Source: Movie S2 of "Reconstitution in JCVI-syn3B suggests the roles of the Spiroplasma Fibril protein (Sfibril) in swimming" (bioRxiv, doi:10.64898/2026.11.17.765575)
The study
The authors express Sfibril from Spiroplasma eriocheiris in syn3, with or without the actin-family proteins SMreB4 and SMreB5, and examine cell shape and swimming.

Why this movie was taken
It belongs to the osmotic shift assay. Phase-contrast microscopy, no fluorescent marker. Left block (2 columns x 4 rows): syn3 expressing SMreB4, SMreB5 and Sfibril ("SMreB45F"). Right block (2 x 4): Spiroplasma (S. eriocheiris). Cells adhere to glass in a flow chamber. The buffer is iso-osmotic PBS-G (about 310 mOsm/kg), then pure water (0 mOsm/kg), then PBS-G again; the panels print the phase, and "Recovery phase" means the return to PBS-G. Recorded at 30 fps. Each panel has its own clock, from 0.00 s to between 179.67 and 200.00 s. The paper gives 300 s per condition, so how the printed clock maps onto the assay is unsure. Scale bar 5 µm.

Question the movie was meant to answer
How, if at all, do the shape and axial length of these cells change with external osmolality, and do the two kinds of cell differ?

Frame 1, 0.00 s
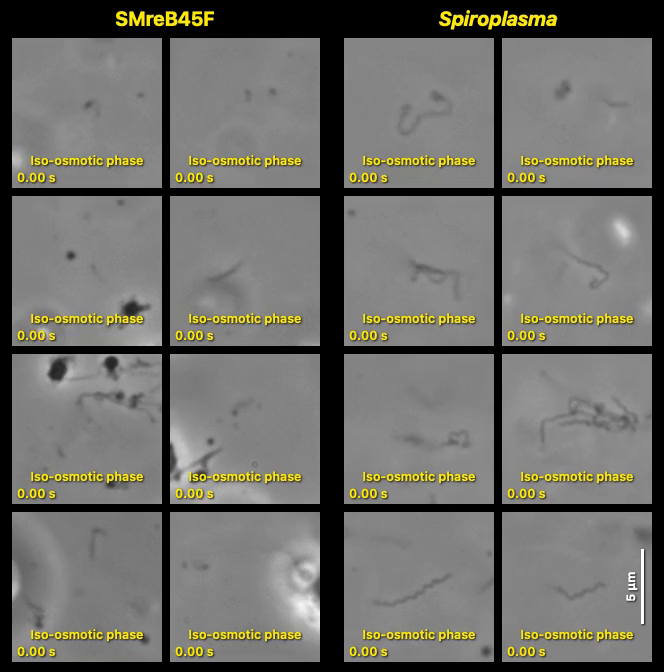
Both kinds of cell are wall-less Mollicutes, so a single membrane separates the cytoplasm from the buffer and shape depends on the internal cytoskeleton. In Spiroplasma, other work places a ribbon of Fibril and MreB-family filaments under the membrane along the shortest helical path. It holds the cell in a helix, and switching of helix handedness, which travels along the body as kinks, drives swimming. Syn3 is normally roughly spherical and lacks this ribbon; here it carries a partial rebuild from Sfibril, SMreB4 and SMreB5. Pure water should draw water inward and raise membrane tension, testing whether the cytoskeleton can hold length and helicity against swelling, and whether any change reverses.

In PBS-G, the cells are at their starting shapes. Several Spiroplasma cells are slender, and the bottom two show a regular zigzag, the projection of an intact helix, in one case about 5–6 µm long. Others are bent, looped or tangled together. The SMreB45F cells are more varied: short rods, hooked filaments, dots, and dark round bodies next to thin threads. Some of these cells are clearly elongated, probably because of the expressed proteins, but I cannot resolve a regular helix in them. A single frame cannot show motility.

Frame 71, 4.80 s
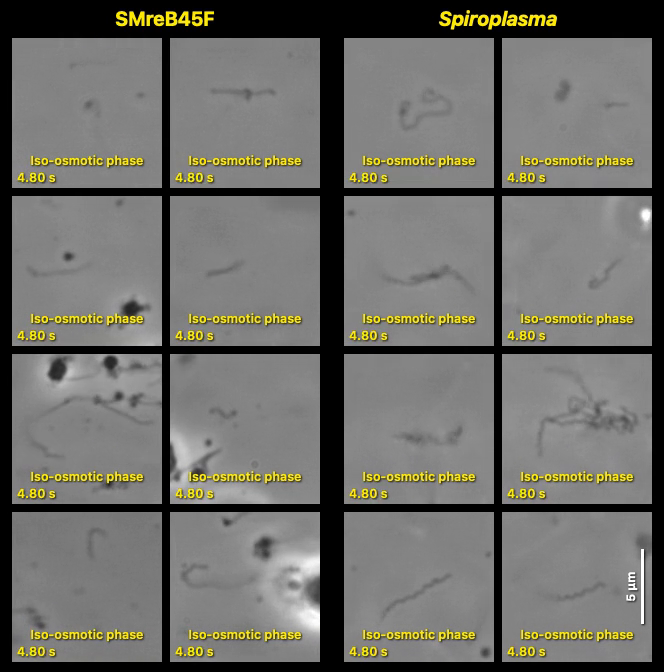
Still in PBS-G, the Spiroplasma cells keep changing their bends while their fine helical pitch holds. The two clearest helices keep their zigzag: one swings its lower end to a new angle, and the other straightens from a shallow V. The looped and folded cells repeatedly open and refold, as expected if handedness switches make kinks, although attachment, Brownian motion and flow could add to this and I cannot follow individual kinks.

Several SMreB45F panels abruptly show filaments at about 4.0–4.8 s, one roughly 4 µm long across the site of two earlier dots. Micrometres of cell growth in under a second is implausible. Background objects and halos change too, so flow, refocusing or an edit probably brought existing cells into view. Some "dots" and "short rods" in my first note may therefore have been parts of longer cells. One small cell now looks wavy, but a regular helix is unproven. None of this is an osmotic response.

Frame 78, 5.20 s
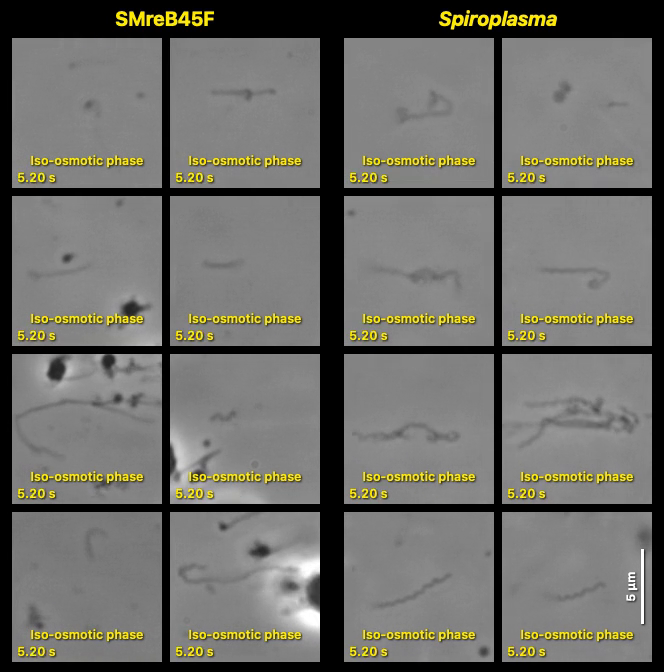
Still in PBS-G, cells of both kinds swing and unfold toward one common axis within 0.4 s, so fluid drag on tethered cells is now the likeliest cause. In Spiroplasma, the folded cell in the second row opens into a nearly straight body, about 4.5 µm across, with a hook at one end. The compact cell in the third row pays out a long arm, and the tangled cells trail free ends the same way. SMreB45F cells follow: a short rod turns onto that axis, and the long arched filament bows further in the same direction. Independent handedness switches should not align so many cells at once, though they may still add bends.

The bottom Spiroplasma helices keep their fine zigzag, suggesting that the cytoskeleton resists this drag. The small wavy SMreB45F cell shows tighter, more regular undulations at similar length, strengthening the case for a helix without proving it. These larger end-to-end spans reflect unfolding, not growth or osmotic lengthening.

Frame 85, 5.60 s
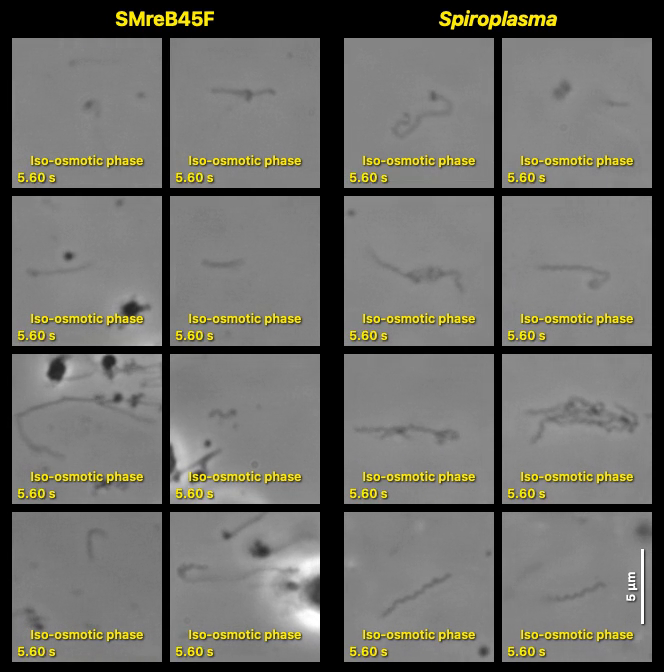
The two kinds of cell now behave differently, still in PBS-G. Most SMreB45F rods and filaments keep the pose they took up at 5.20 s, while several Spiroplasma cells bend again in different directions. The top Spiroplasma cell curls one end into a loop, the one in the second row lifts its long arm off the common axis, and the arched cell in the third row flattens. The tangled cells pull in or bend their trailing ends. Steady shared drag alone would not predict this, so handedness switching plausibly adds bends on top of the flow, although looser attachment or uneven flow could also contribute.

The clearest Spiroplasma helix swings its lower end and straightens, with its fine pitch and length of about 5.5 µm nearly unchanged, so it bends without unwinding. The small wavy SMreB45F cell is the exception in its group: its crests shift while its span stays near 1.7 µm. That fits rotation or changing bends, and does not prove handedness switching.

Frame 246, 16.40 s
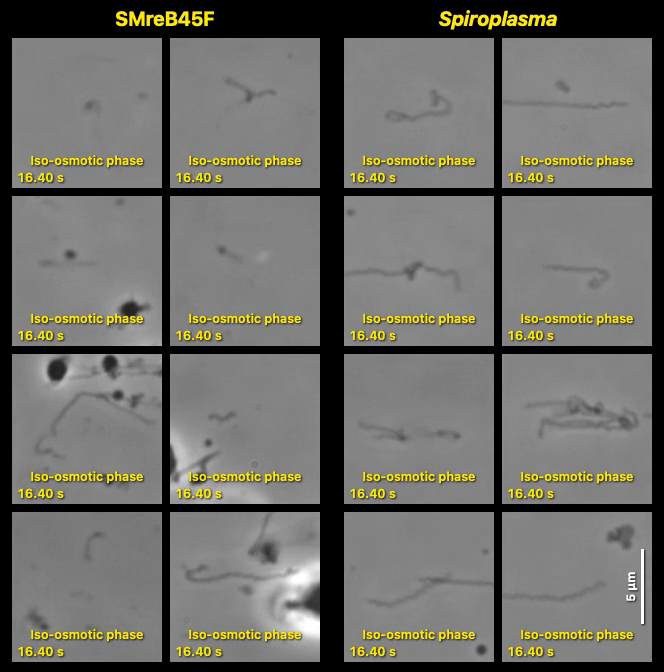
Drag now draws tethered cells out, still in PBS-G, and shows how much body had been folded or out of focus. The top-right Spiroplasma cell, a stub at 5.60 s, is by 7.20 s a straight filament at least 8.4 µm long, leaving the field along the common axis and still taut at 16.40 s. The second-row left cell reaches the panel edge by 11.20 s. The bottom-right cell does so at 7.20 s and again from 14.40 s, while its opposite tip stays put with its zigzag and is probably held by the glass. Its neighbour's extra length belongs to a second cell lying across it. None of this is growth or osmotic lengthening.

Handedness switching may add bends: the looped top-left and third-row Spiroplasma cells repeatedly open and close, whereas the hooked one barely moves.

In SMreB45F, one filament folds at its dark body by 9.20 s and keeps that angle, while the long arched cell holds its curve until 14.40 s, then kinks sharply by 16.40 s. Sfibril and the SMreBs could drive such bends, but changing drag on a flexible tethered filament could also produce them. The small wavy cell keeps its undulations and span of about 1.7 µm.

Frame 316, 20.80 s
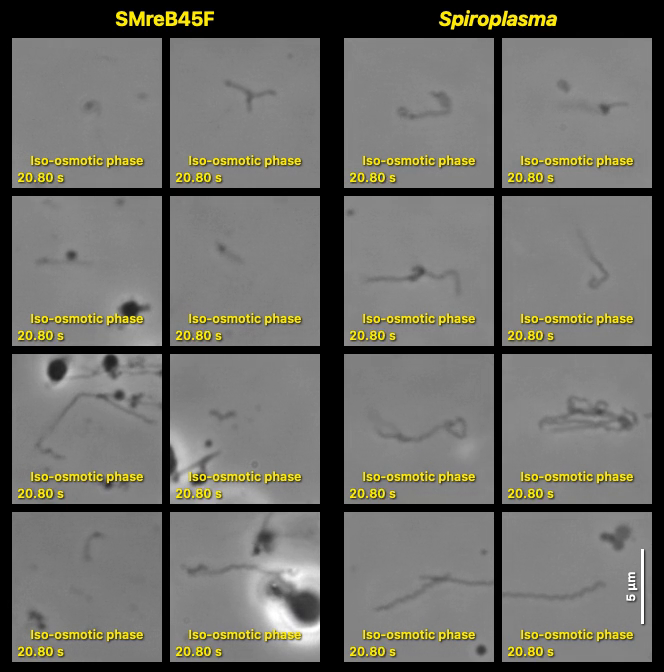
Still in PBS-G, the pull on some Spiroplasma cells lapses, and the freed bodies recoil or swing while their helical core persists. The top-right cell, taut and at least 8.4 µm long at 16.40 s, draws back to a dark clump on a tail by 17.20 s and is still mostly clumped at 20.80 s. The hooked cell curls its long arm from 17.20 s and lifts it by about 60° around its hooked end, suggesting that this end is attached. Elastic recoil, Brownian motion and handedness switching could all act once drag falls, and I cannot separate them.

The second-row left and bottom cells stay drawn out. The bottom-right one again shows a regular zigzag along a body of unchanged reach, and its lower left neighbour straightens with fine pitch visible, so their smoothness at 16.40 s was probably focus or motion blur rather than stretching of the helix.

The third-row left cell switches between a V with a separate closed ring and a continuous curved body. Its "pieces" are probably one cell whose middle leaves the focal plane.

Most SMreB45F cells change less. The small wavy cell keeps its span, and the strongly kinked one holds its angle. A third arm becomes clearer on the forked cell; because a stub was already present, reorientation or focus is likelier than growth.

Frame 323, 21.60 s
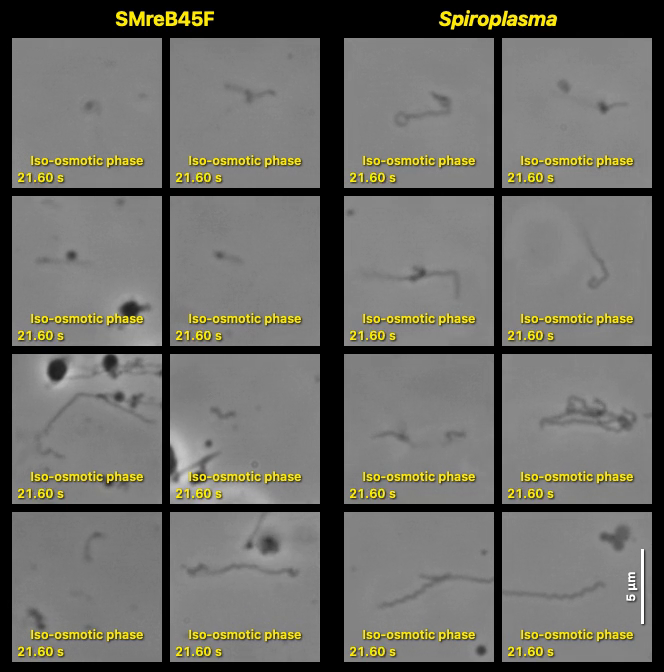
Still in PBS-G, the long SMreB45F cell in the bottom row proves to be one continuous filament about 7.5 µm long, wavy along its middle and knobbly at both ends. A large dark body that had covered its right end leaves between 21.20 and 21.60 s, while the filament stays almost in place. The filament is therefore probably held to the glass at several points, and its newly visible length is not growth. The forked cell's third arm shortens to a stub within 0.8 s, supporting reorientation over growth. The small wavy cell tilts but keeps its span of about 1.6 µm.

Spiroplasma cells again bend more at their free parts: the top-left cell rounds one end into a loop as its other end unfolds, and the third-row cell opens its closed ring into a hook while its middle fades, probably out of focus. Handedness switching fits these rapid changes, but Brownian motion and drag remain possible. The two lower helices keep their pitch and reach.

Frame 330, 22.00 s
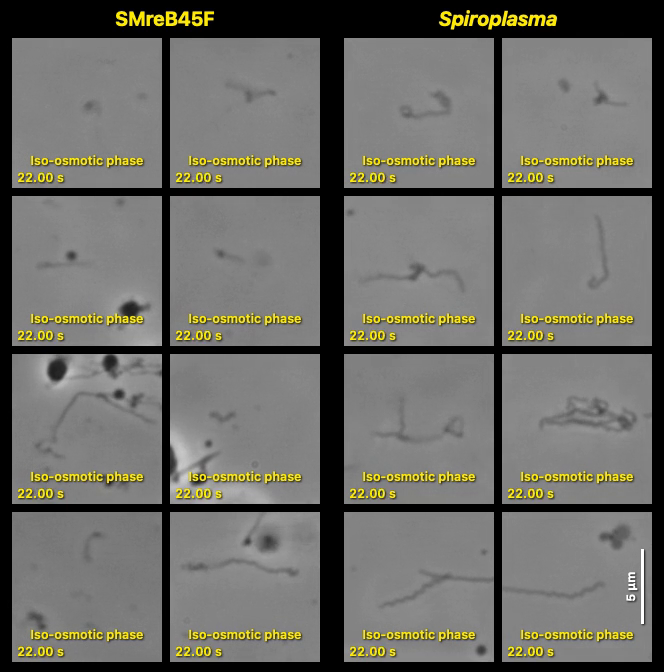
Still in PBS-G, the Spiroplasma cells rearrange their free parts within 0.4 s while their fine helical pitch persists. The hooked cell swings its long arm about 20° toward upright, and the arm's faint far end becomes sharp, while the hooked end stays put. This strengthens the case for a tether there and for movement in and out of the focal plane. Its neighbour turns a right-angled bend into a wavy curve, leaving its central knot in place. Handedness switching could move such bends, but passive pivoting and drag remain possible.

The third-row left cell regains its middle, as focus loss predicted, but an upright arm about 2.5 µm long now makes a three-way junction. My one-cell reading is therefore less secure: this could be a folded cell or two overlapping cells, and growth is implausible.

Among SMreB45F cells, the kinked filament swings its lower leg downward, sharpening its bend. The small wavy cell levels out at about 1.6 µm, so reorientation does not yet mean shortening.

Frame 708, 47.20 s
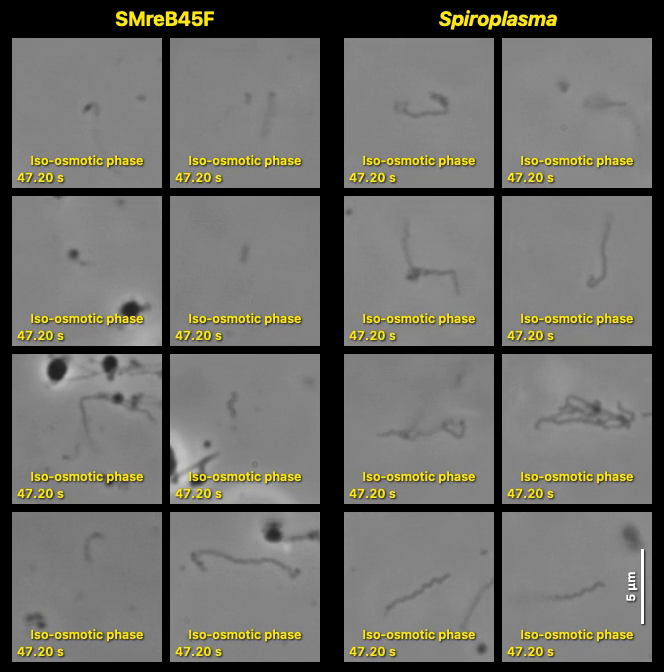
Still in PBS-G, cells of both kinds drift off the common axis of 5.20 s, as tethered bodies do once flow stops and Brownian motion takes over. A Spiroplasma arm swings up by 26 s around its fixed central knot. The small SMreB45F wavy cell turns almost perpendicular at about 30–39 s, keeping its crests and a span of about 1.7 µm, so it behaves as a fairly stiff body pivoting on a tether. An SMreB45F short rod turns only after about 43 s. If the panels come from separate recordings, flow may simply have stopped at different times, so this stagger need not reflect differences between cells.

The SMreB45F "forked cell" becomes two separate rods as the longer one pivots about its fixed far end, so it was probably two overlapping cells rather than one branched cell. The long filament unfolds one knobbly end into a hook, while its other end stays put.

In Spiroplasma, one lower body loses its smooth extension by 26 s, leaving a regular helix of about 5 µm, which supports the overlap reading. The other keeps a sharp zigzag near its fixed tip while its far part blurs, so its visible length understates the whole cell. Neither shows osmotic shortening.

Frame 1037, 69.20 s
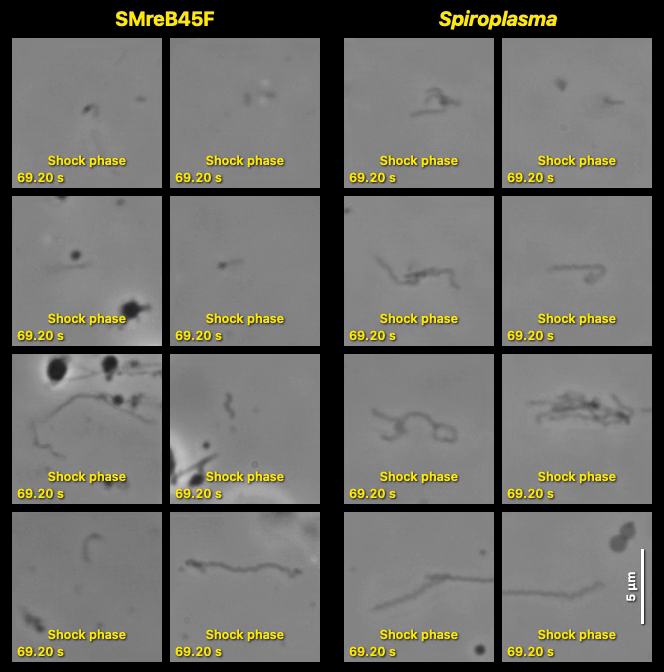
The cells are now labelled as being in water, Spiroplasma from about 60 s and SMreB45F from about 65–67 s, but they still have their PBS-G shapes, so little water has probably reached them. Flow arrives first. Between 65.60 and 69.20 s a Spiroplasma arm and an SMreB45F rod swing onto the common axis, the kinked SMreB45F filament opens, and the bottom-right Spiroplasma cell is drawn out to at least 6.8 µm, past the panel edge.

That cell and its neighbour look smoother, but both did so in flowing PBS-G at 16.40 s, so this is weak evidence for membrane tension stretching the helix. The fork on the left body is again an overlapping cell, so its extra length is not elongation.

No cell followed here clearly swells into a sphere or bursts. The small wavy SMreB45F cell keeps its crests and a span of about 1.7 µm. Two neighbouring SMreB45F rods look like dots by 65.60 s; they had the same look at 0.00 s, before flow laid them down, so tilting out of view is likelier than rounding.

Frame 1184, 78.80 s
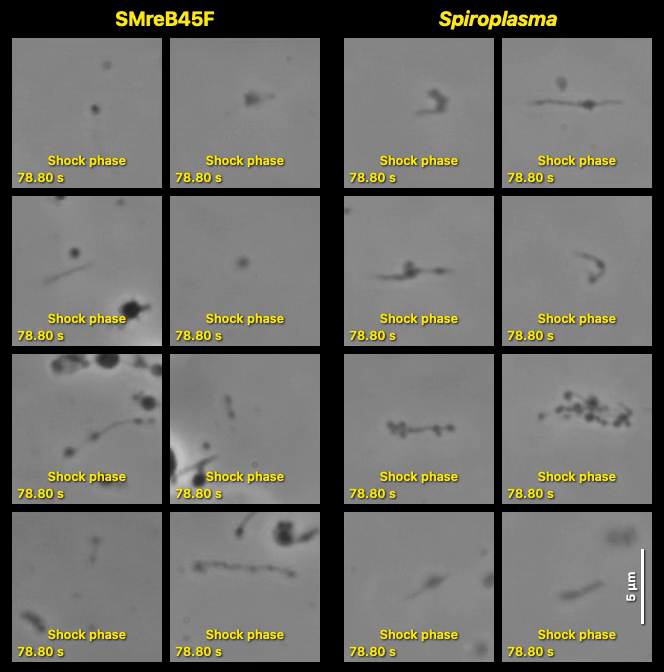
Water has now clearly reached the cells, and both kinds lose their slender shape by beading and shortening. Swelling probably raises membrane tension until a thin tube is unstable and gathers its contents into beads joined by threads ("pearling"), overpowering or detaching from the cytoskeleton.

In Spiroplasma, the bottom-right cell draws back from the panel edge after 70.80 s, from at least 6.8 µm to about 5 µm by 72.40 s and about 3.2 µm by 78.80 s, as its zigzag disappears. Its neighbour bulges by 74.00 s. The top-right cell, pulled straight at 73.60 s with short side loops, takes them up into a bead by 77.20 s, and the third-row cells bead after 75.60 s. A native ribbon therefore does not prevent collapse.

In SMreB45F, the kinked filament beads by 74.00 s, while the hooked cell, long filament and small wavy cell do so only between 77.20 and 78.80 s. The long filament shortens from about 7.8 to 7 µm, and the wavy cell becomes two beads at nearly unchanged span, as if pinned to the glass. Counted from each panel's label, collapse starts after roughly 8–17 s in both kinds, and panels relabelled together collapse together, so arrival of water probably sets the order more than cell type does. One SMreB45F rod has not responded.

One dark round body beside the kinked filament abruptly pales by 75.60 s, possibly through lysis.

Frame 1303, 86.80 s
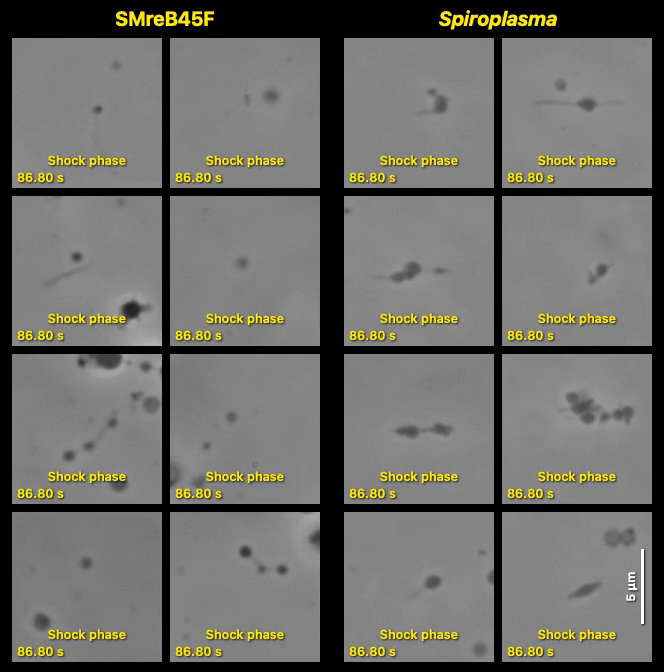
Beads now merge into fewer, larger bodies, so pearling is giving way to collapse as swelling and surface tension favour compact shapes. The long SMreB45F filament goes from five beads to four by 84.00 s. It then abruptly folds by 85.60 s, probably as its left attachment fails, leaving three beads along about 3 µm by 86.80 s. The third-row filament likewise loses its far reach after 84.00 s, and both two-bead SMreB45F cells become single spheres. One SMreB45F rod stays thin at about 3 µm; it may be stiffer, or already leaky and so unable to swell.

Spiroplasma cells also gather their contents, but several keep thin tails or spindle ends. The top-right cell's bead enlarges as its arms thin, while its span holds near 6 µm. These threads could contain residual ribbon or be membrane tethers pinned to glass.

Another dark body beside the third-row SMreB45F filament pales between 84.00 and 85.60 s, consistent with lysis.

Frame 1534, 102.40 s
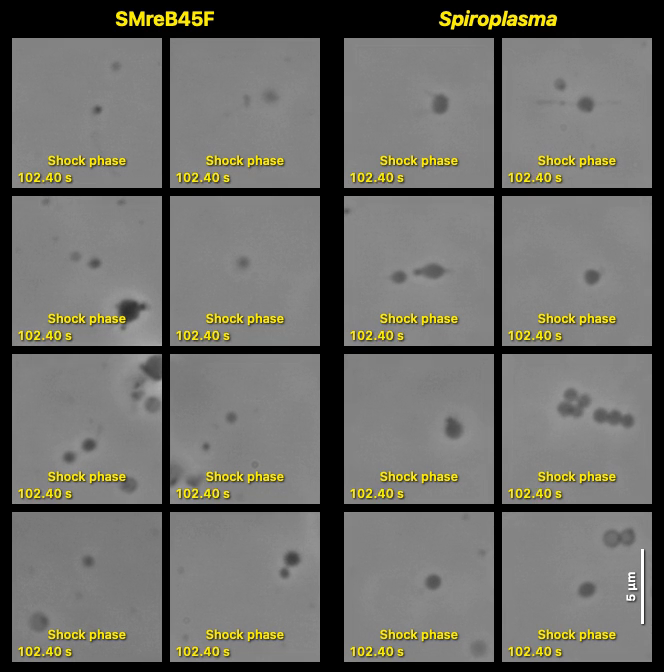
Both kinds of cell are reaching the same endpoint: most lose their remaining long axis and round up, as swelling and membrane tension outweigh whatever resistance the cytoskeleton still offers. Spiroplasma's bottom-right spindle shortens from about 2.4 to 1.1 µm, its left neighbour loses its tail, and the third-row pair of beads draws in from about 4 to 1.5 µm. The tangled group resolves into a cluster and a row of spheres. The top-right cell keeps faint arms about 6 µm across, so these are probably nearly empty, glass-pinned membrane tethers.

In SMreB45F, the third-row and bottom filaments each go from three beads to two. The thin rod holds near 3 µm until about 98 s, then gathers into a sphere by 102.40 s. The dark round body beside it pales in the same few seconds, so water probably reached this field late; delayed exchange explains the rod's persistence better than stiffness or the leakage I suggested. A dark round body in the bottom-left SMreB45F panel also pales, probably by lysis, but the compact cells mostly stay dark and appear intact.

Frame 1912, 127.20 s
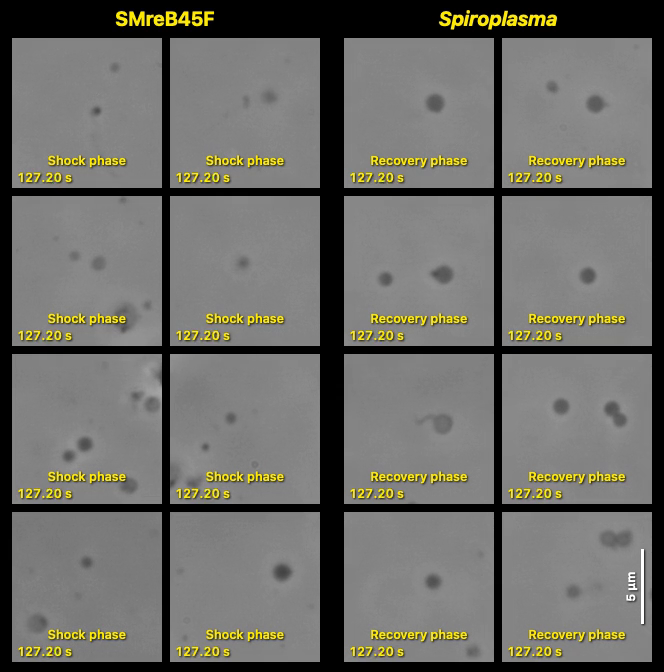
Spiroplasma finishes rounding in water, and some rounded cells fail. The top-right cell has lost its left arm by 119.20 s and shifts toward the remaining right-hand one, supporting glass-pinned tethers under tension. The bottom-right sphere, about 1.1 µm across, pales and widens slightly between 116.80 and 118.00 s, so it probably leaked, and compact, dark cells were not safe. In the tangled group several spheres blur and float off between about 104 and 113 s, leaving three, so most of that loss is detachment.

The Spiroplasma panels are relabelled PBS-G at about 120 s. Most of these fields jump by about 0.4 µm at that frame, so the recording was probably interrupted for an unknown time. Across this break the top-right arm becomes a stub, the ghost is smaller with a thin thread, and the third-row left cell turns pale with a thin wavy tail, perhaps membrane or leftover cytoskeleton. No helix or long axis has reappeared by 127.20 s.

SMreB45F is still labelled as in water. The bottom filament's two beads become one larger sphere by 114.80 s, probably by merging, while the third-row pair stays separate. The second-row left body swells from about 0.7 to 0.9 µm and pales, through dilution or leakage.

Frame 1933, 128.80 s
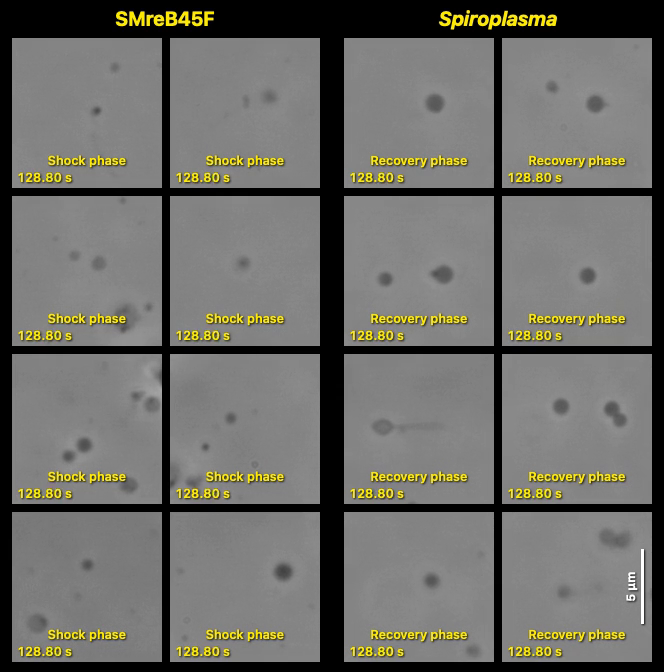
The lysed third-row Spiroplasma cell is being pulled out on a tether, which is not the same as regaining length. Its pale body barely moves until 128.00 s, then shifts about 4 µm by 128.80 s and swings past its own tail. The tail now trails behind, straight and about 3 µm long, back to roughly where the body had sat, and the body is drawn from round into a lemon shape. Drag from the incoming buffer probably pulled a soft, depressurised envelope away from a point still stuck to the glass. The tail could be a membrane tube lengthening under load or a leftover ribbon unbending. Its waves vanish as it straightens, so they are weak evidence of a surviving helix.

The bottom-right ghost also drifts about 0.6 µm in the same direction, supporting drag. The dark Spiroplasma spheres keep their size and place with no returning helix, and SMreB45F cells, still labelled as in water, barely change.

